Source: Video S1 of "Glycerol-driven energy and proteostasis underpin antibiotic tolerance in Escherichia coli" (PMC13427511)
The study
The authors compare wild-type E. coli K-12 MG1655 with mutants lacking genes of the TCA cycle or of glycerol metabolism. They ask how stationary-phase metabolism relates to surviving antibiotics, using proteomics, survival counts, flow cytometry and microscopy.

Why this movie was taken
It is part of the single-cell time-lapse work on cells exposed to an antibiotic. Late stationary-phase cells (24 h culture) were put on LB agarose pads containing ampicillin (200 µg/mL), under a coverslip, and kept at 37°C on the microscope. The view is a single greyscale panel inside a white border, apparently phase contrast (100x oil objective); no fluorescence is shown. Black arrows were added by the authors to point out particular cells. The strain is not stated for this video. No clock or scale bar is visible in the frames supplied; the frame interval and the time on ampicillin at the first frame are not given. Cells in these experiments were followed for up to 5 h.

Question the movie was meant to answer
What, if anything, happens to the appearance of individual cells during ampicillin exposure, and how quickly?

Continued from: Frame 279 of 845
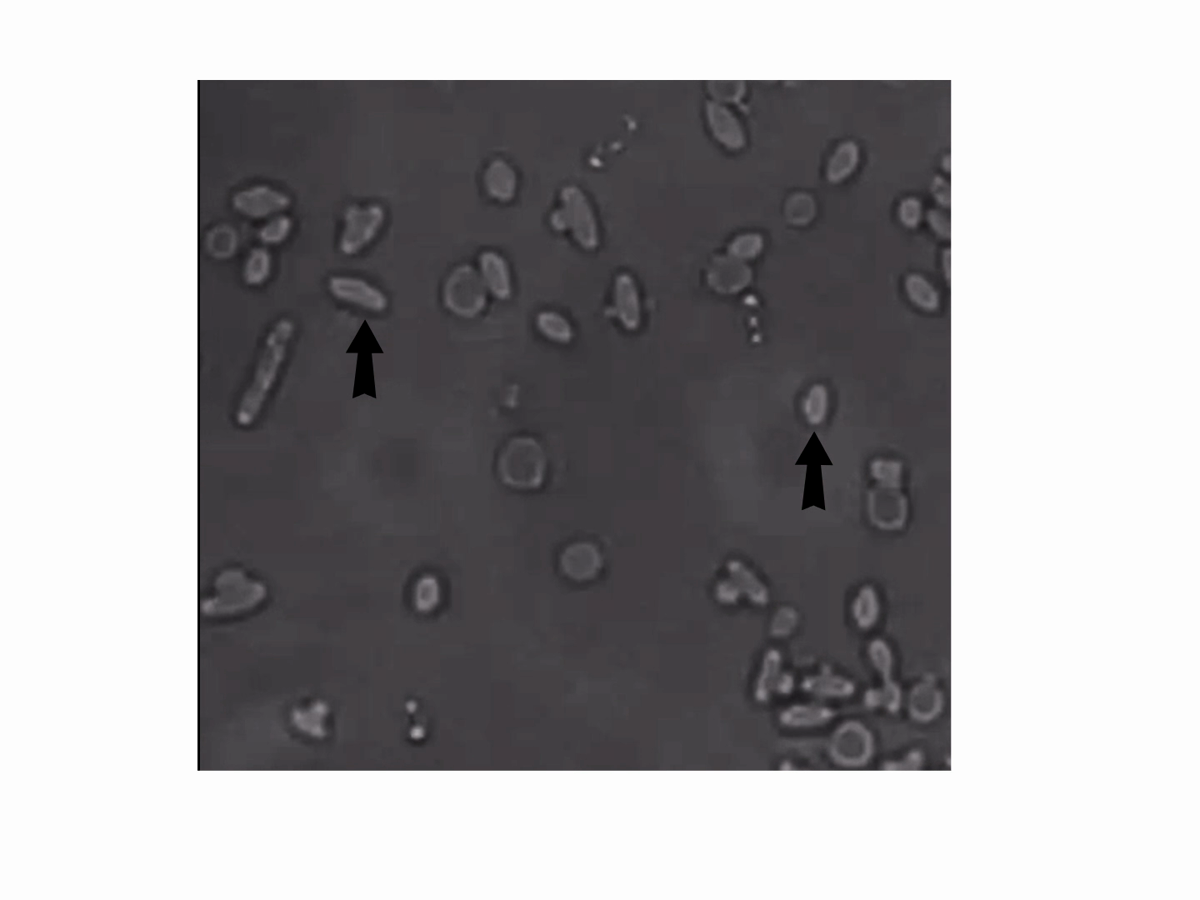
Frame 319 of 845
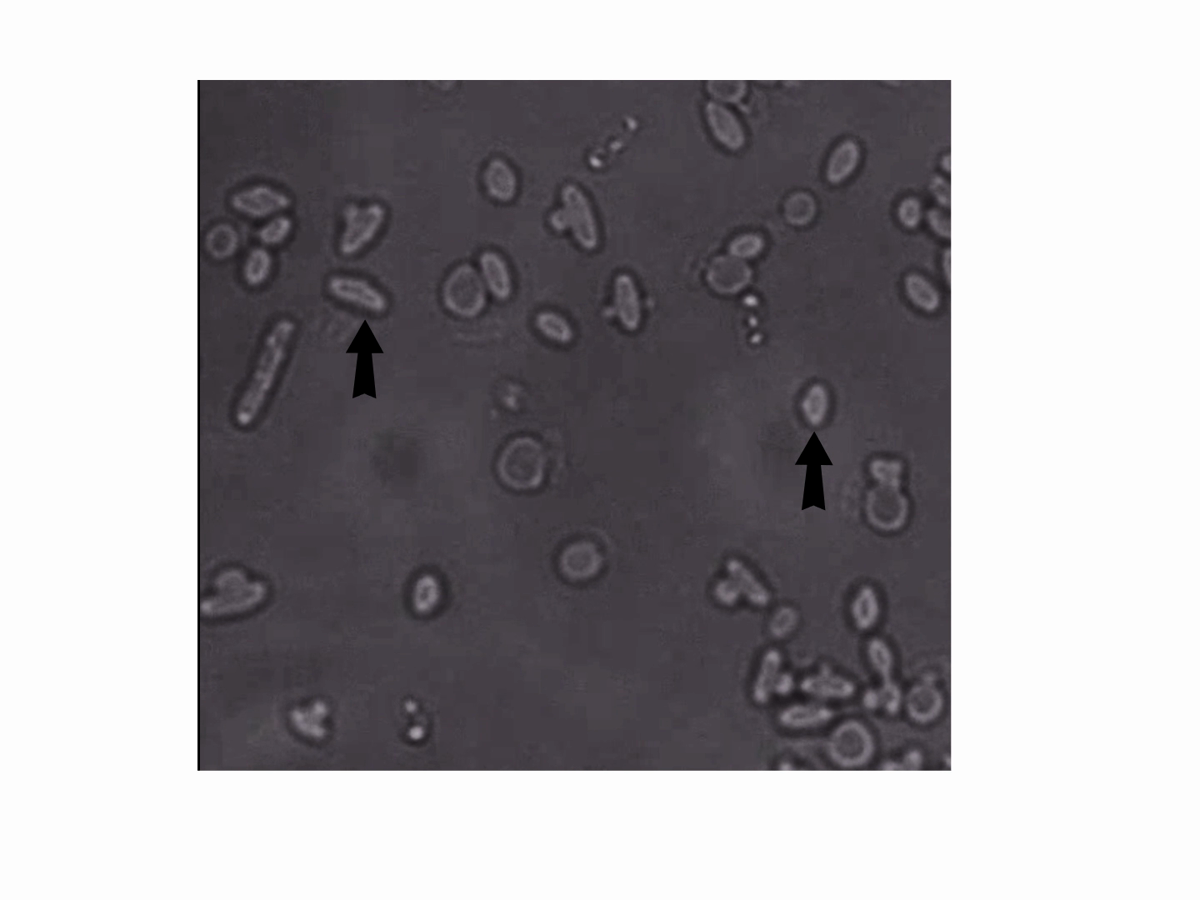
The population remains arrested: no sphere bursts, no bulge tears, and no rod elongates or divides. The spheres keep their size and closed outlines, so they still show no net water influx. Intact rods, damaged cells and debris all regain edge and interior detail early in the interval, then hold steady, which supports reading frame 279 as an image-quality step and not as leakage.

The rod between the two sphere-bearing pairs carries small protrusions on both flanks near midcell, and has carried them at the same size since the movie began. Paired breaches there would fit wall weakness around a division site, where ampicillin can block septal synthesis, and they have stayed small. Faint arcs also lie beside several spheres and were likewise present at the start. They may be shed envelope or remnants of ruptured cells, though optical fringes could look similar; either way they are not fresh lysis.

The arrowed rod remains compact, and the tapered cell keeps its pointed flank without a bulge. Neither has grown, so their stillness still does not separate dormancy from death.

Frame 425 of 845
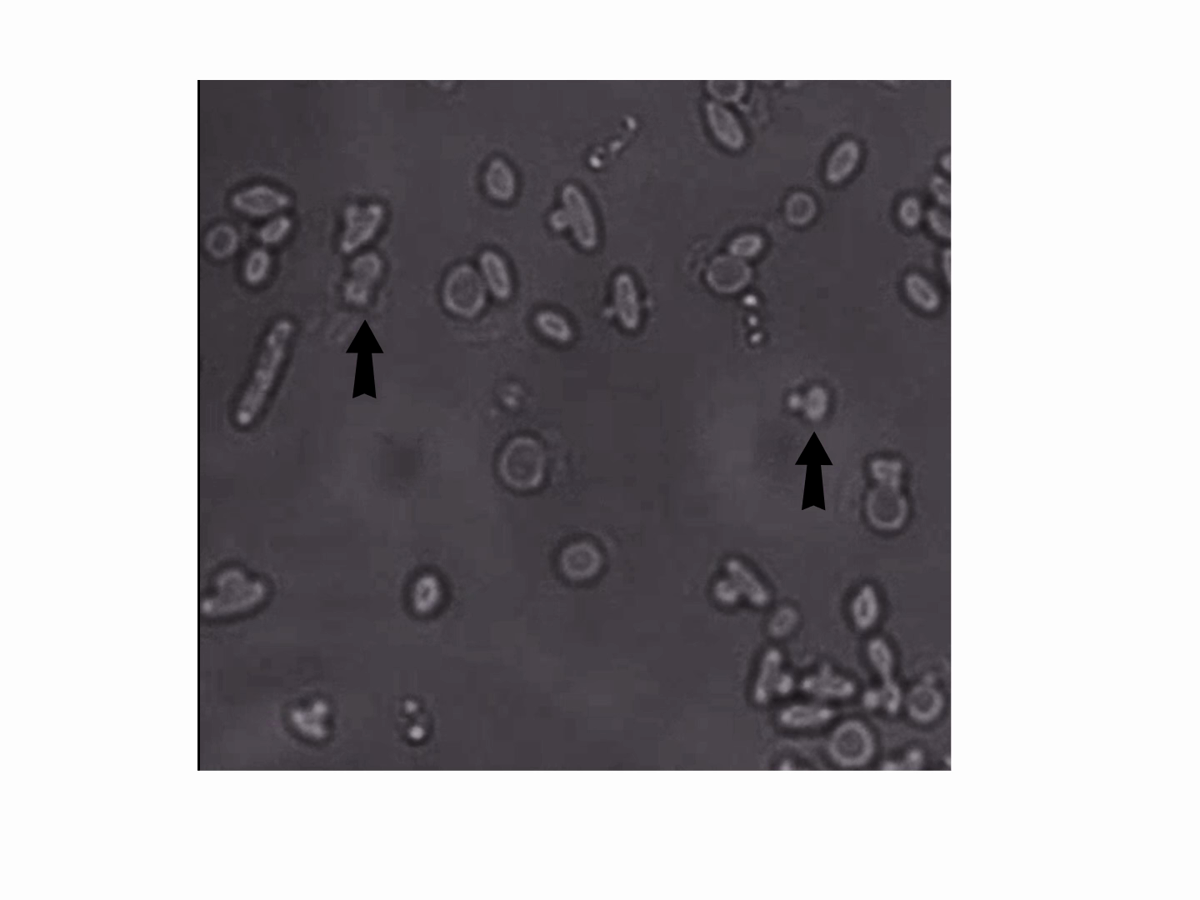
Both arrowed cells now fail, one after the other, and each begins with a bleb from one flank. The tapered cell goes first: between frames 333 and 335 a small bleb emerges at the pointed spot its flank has shown since the start, reaches nearly full size within about ten frames, and then persists. The body shortens only by about a tenth and stays dense, so little cytoplasm has left it. This fits inner membrane pushing through a small wall gap and remaining sealed.

The rod keeps its length until frame 393. By frame 395 a bleb stands on its flank near midcell, and by 399 the rod behind it has shrunk to little more than half its length as the bleb swells. Cytoplasm is probably streaming through a wide gap into the expanding sac, leaving a short stump of rod beside it. Sac and stump together cover about the same area as the rod did, so the cell has not lysed, but they are paler while neighbouring rods are not, which suggests dilution or partial leakage. In other work, bulging under β-lactams also takes only seconds (PMC8372035).

The stillness I thought might mean dormancy or death was, in these two cells, a delay before failure. They probably resumed enough wall turnover to be vulnerable without visibly elongating. The other damaged cells remain static.

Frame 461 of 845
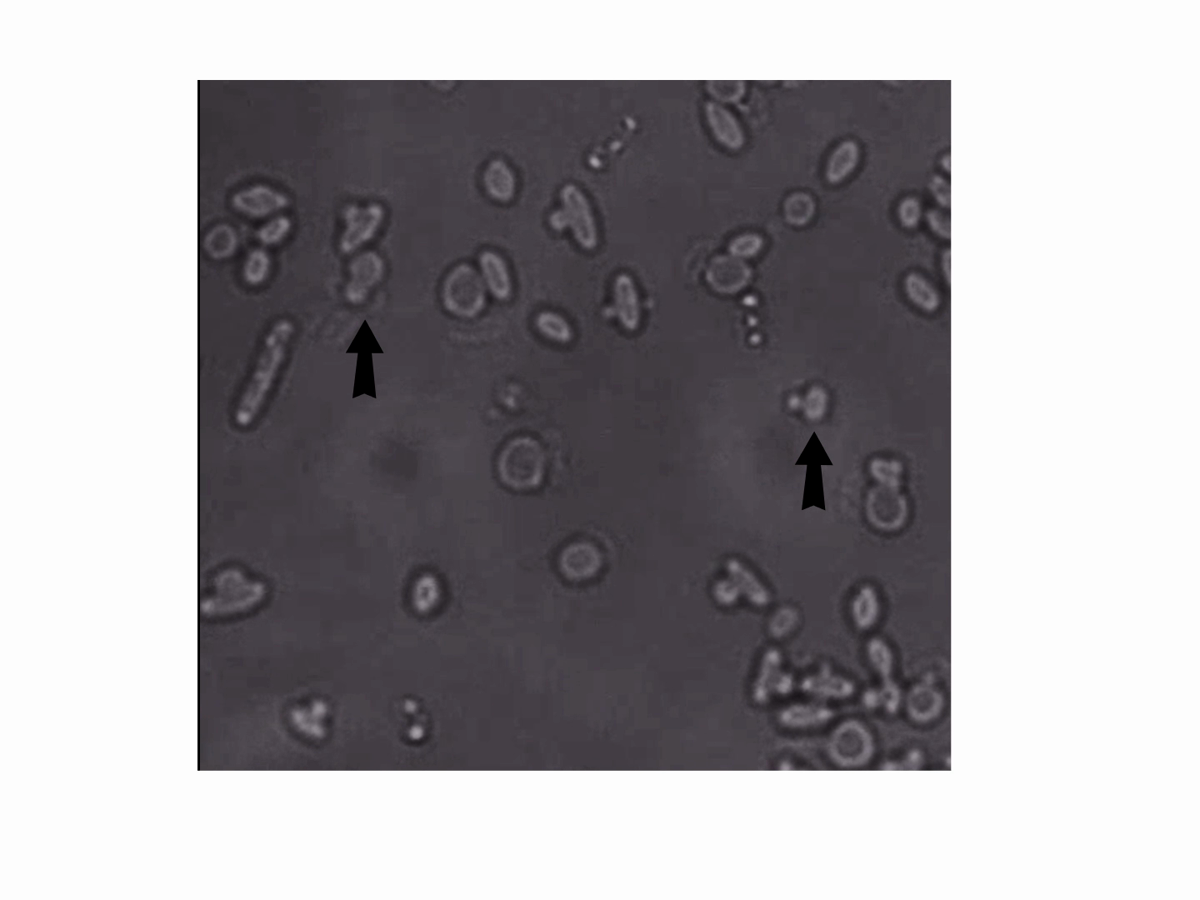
The arrowed rod continues to empty into its membrane sac after the abrupt failure. The sac beside its neighbour grows and becomes rounder and smoother, while the stump of the former rod shrinks and loses its ragged edge, so that the two blend into a pale, lopsided dumbbell. Surrounding cells keep their texture and contrast, so focus alone is an unlikely cause. Freed from the wall's shape, the membrane is probably relaxing toward the sphere that tension favours, with cytoplasm still passing from the stump into the sac and the remaining wall perhaps holding the stump. The breach was fast, but this remodelling is slower. The sac keeps a closed outline and has not burst, though its increasing paleness leaves open whether it is sealed or leaking.

The arrowed tapered cell keeps its small bleb beside a dense body, so its wall gap has not visibly led to further extrusion or lysis. The other bulged cells and spheres also hold, showing again that damaged forms can persist after the wall fails.

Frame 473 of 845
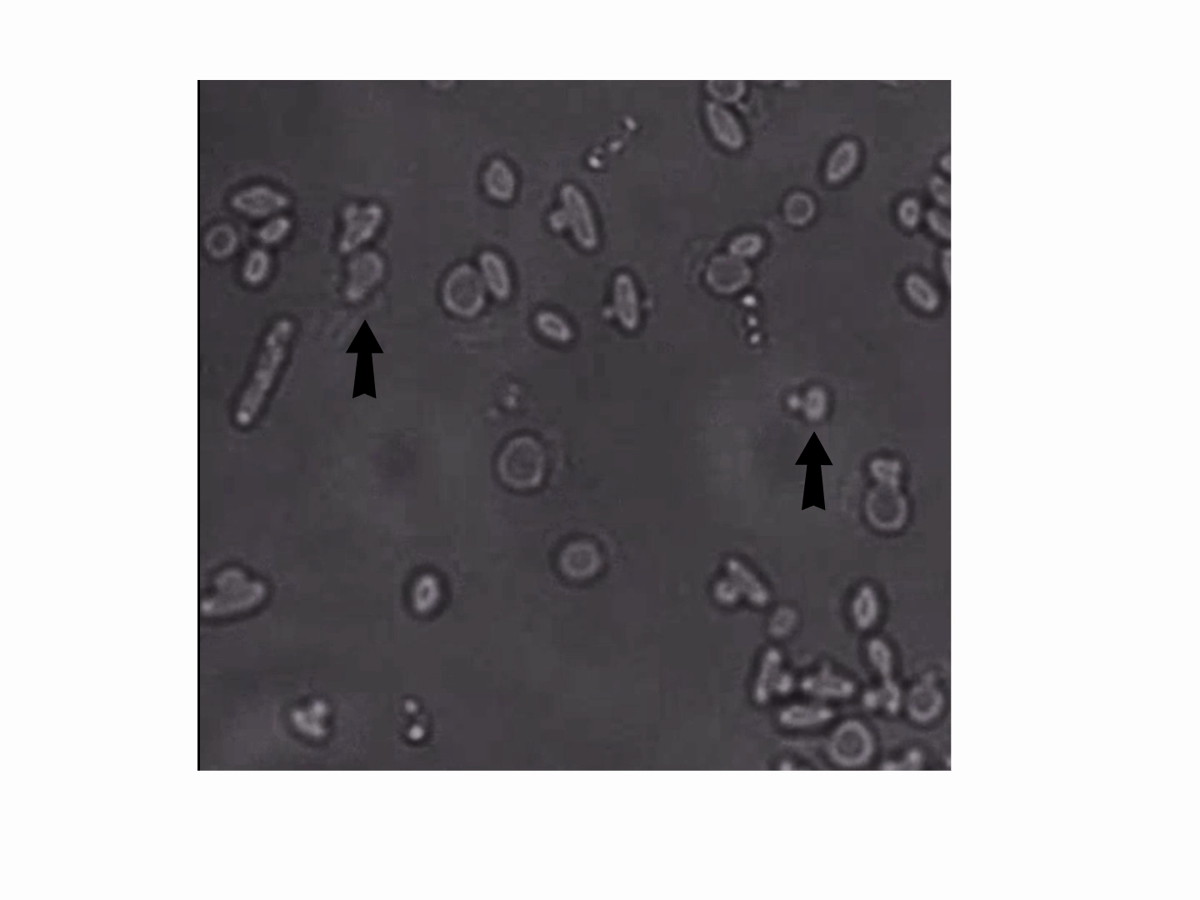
The cells nearly hold their state over this short interval: no membrane sac bursts, no new bleb appears, and no rod elongates or divides. The arrowed rod's remnant is still a pale, lopsided dumbbell, but its outline becomes very slightly shorter and rounder, so relaxation toward a sphere is slow and has not stopped. Residual wall may still hold the smaller lobe, or the membrane may have too little pressure behind it to round quickly. Its slightly smoother interior is not evidence of further emptying, because intact rods and the faint arcs beside the spheres soften with it, as expected from image quality.

The arrowed tapered cell keeps its small bleb and dense body, so its wall gap has not visibly widened. Fast breaches followed by slow or no further change do not show whether either cell is still viable.

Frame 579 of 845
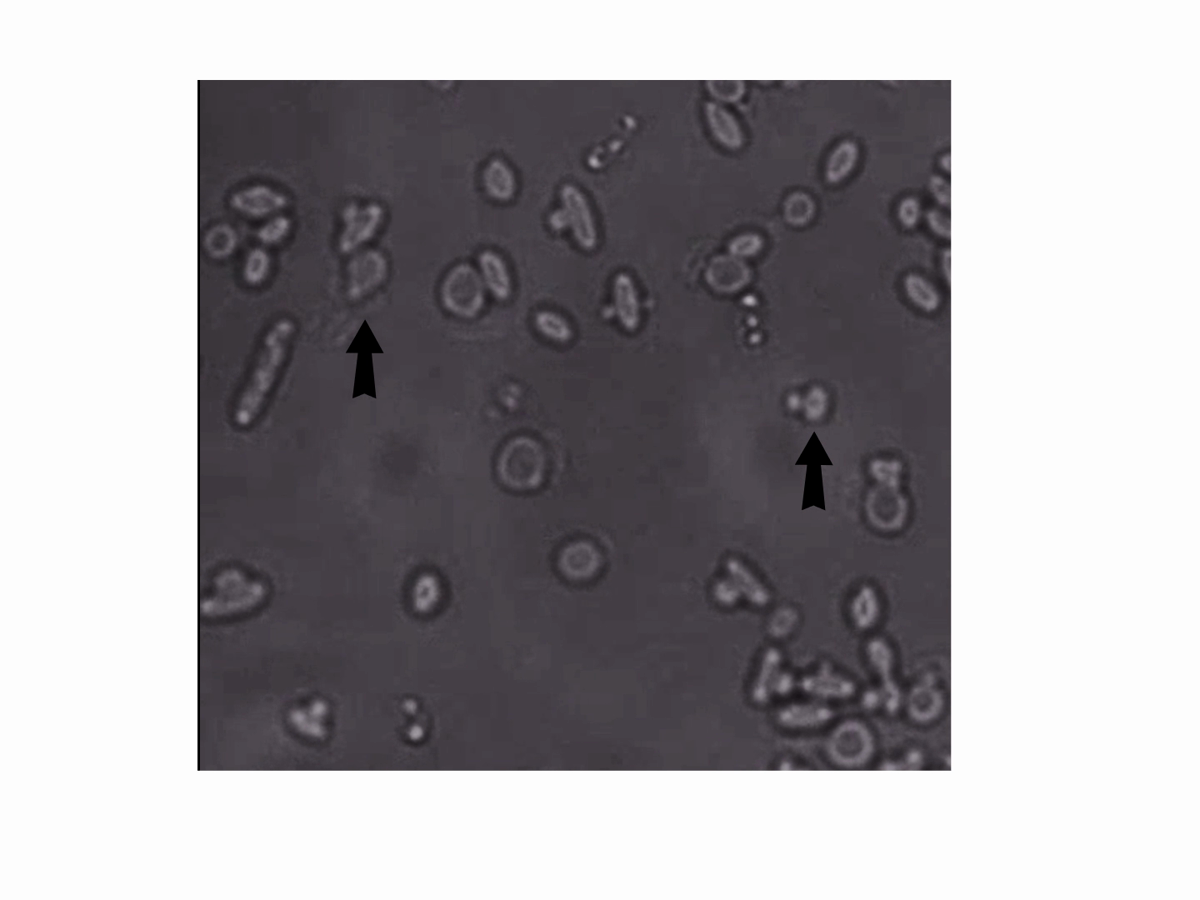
The population is again mostly arrested after wall failure: no sphere bursts, no bulge visibly tears, and no rod elongates or divides. The exception is the arrowed rod's remnant, which keeps rounding up throughout the interval. Its smaller lobe, the last of the former rod, shrinks to a narrow tip and is absorbed into the larger one, leaving a pale, tapered oval instead of a clear dumbbell. Neighbouring rods and spheres keep their outlines, so the last constraining wall there may be yielding or being digested, letting the remaining cytoplasm pass into the sac. The body covers nearly the same area as before and has not vanished, so there is no sign of rupture. It grows somewhat paler relative to the intact rods, which fits dilution, leakage or simply the change of shape.

The arrowed tapered cell keeps its small bleb beside a dense body, with no visible widening of the breach. Compact neighbours without bulges also stay unchanged, but whether they are dormant, tolerant or dead cannot be told without seeing regrowth after drug removal.

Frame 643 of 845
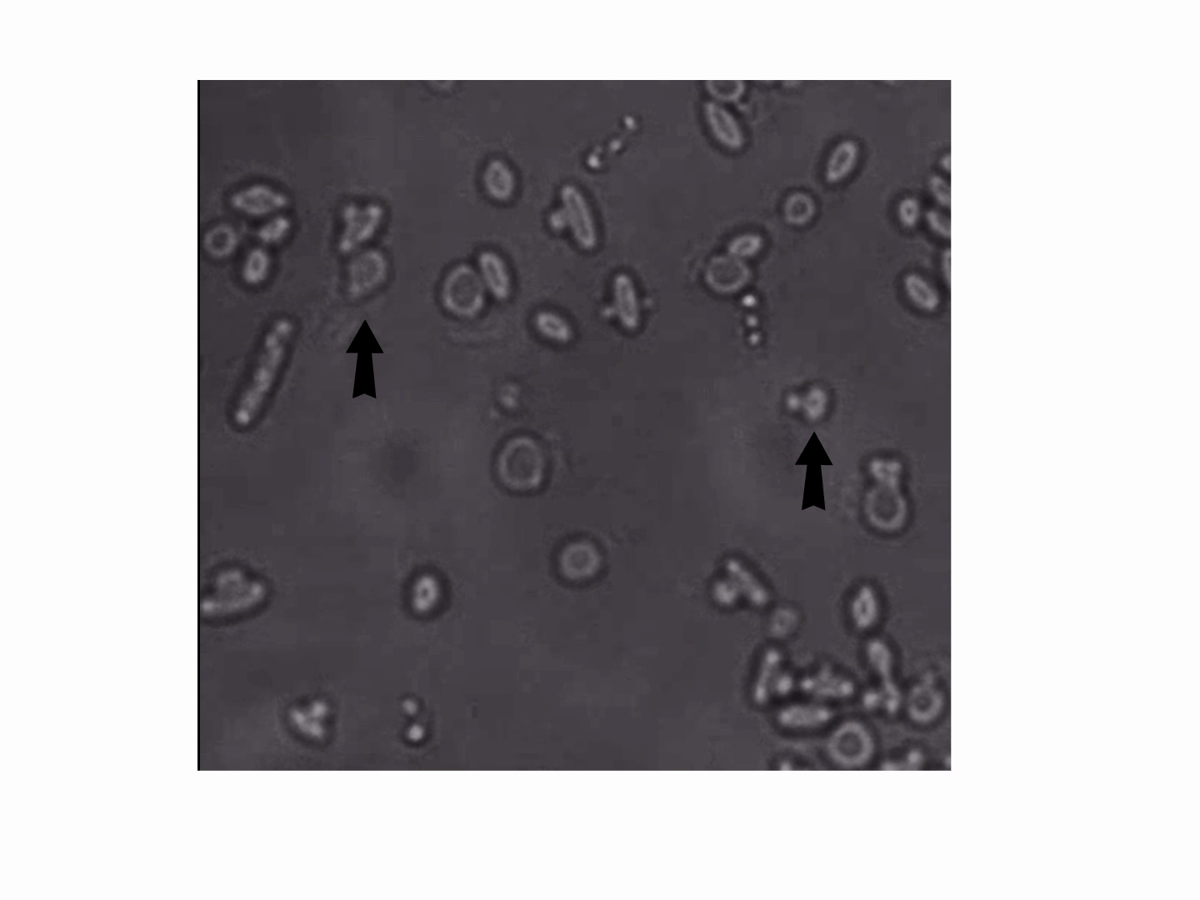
The population stays arrested: no sphere bursts, no new bleb appears, and no rod elongates or divides. The arrowed rod's remnant is still changing slowly. The narrow tip left from the former rod blends further into the sac, so the oval loses its last concave edge. Residual wall or outer membrane may slow this rounding, or the membrane may be too leaky to sustain the pressure that would finish it. Its area does not grow, so there is no sign of net water influx or approaching rupture.

The arrowed tapered cell keeps its bleb and dense body, as expected if its breach is stable and pressure across the membrane is low. One bulged rod in the dense lower cluster looks slightly more lobed, but other cells change texture too, so I would not call this new wall failure. The slow aftermath of both arrowed failures again separates a fast breach from a slow, uncertain fate.

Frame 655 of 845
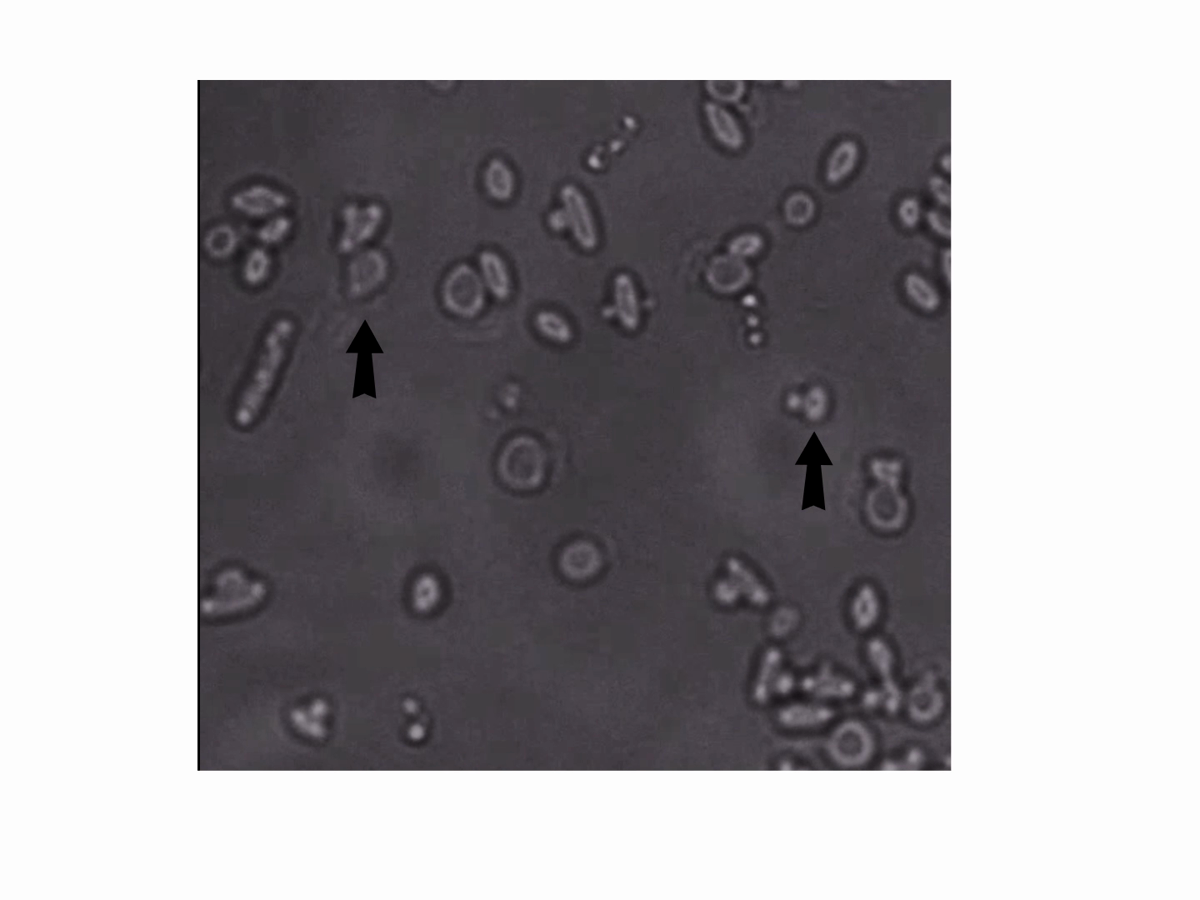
The population stays arrested over this short interval: no sphere bursts, no bulge tears, and no rod elongates, divides or gains a bleb. The arrowed rod's remnant remains a pale, tapered oval and the arrowed tapered cell keeps its bleb beside a dense body, so neither breach visibly progresses. Both fit low pressure across the membrane, whether it is sealed and osmotically balanced or already permeable.

The rod with small protrusions on both flanks also keeps them at the same size, so if these are membrane pushed through wall gaps, the gaps are not widening. Faint envelope-like arcs beside the spheres dim and return along with fine detail across the field, which reflects image quality and not fresh shedding or lysis. The plateau adds no evidence about which cells are still viable.

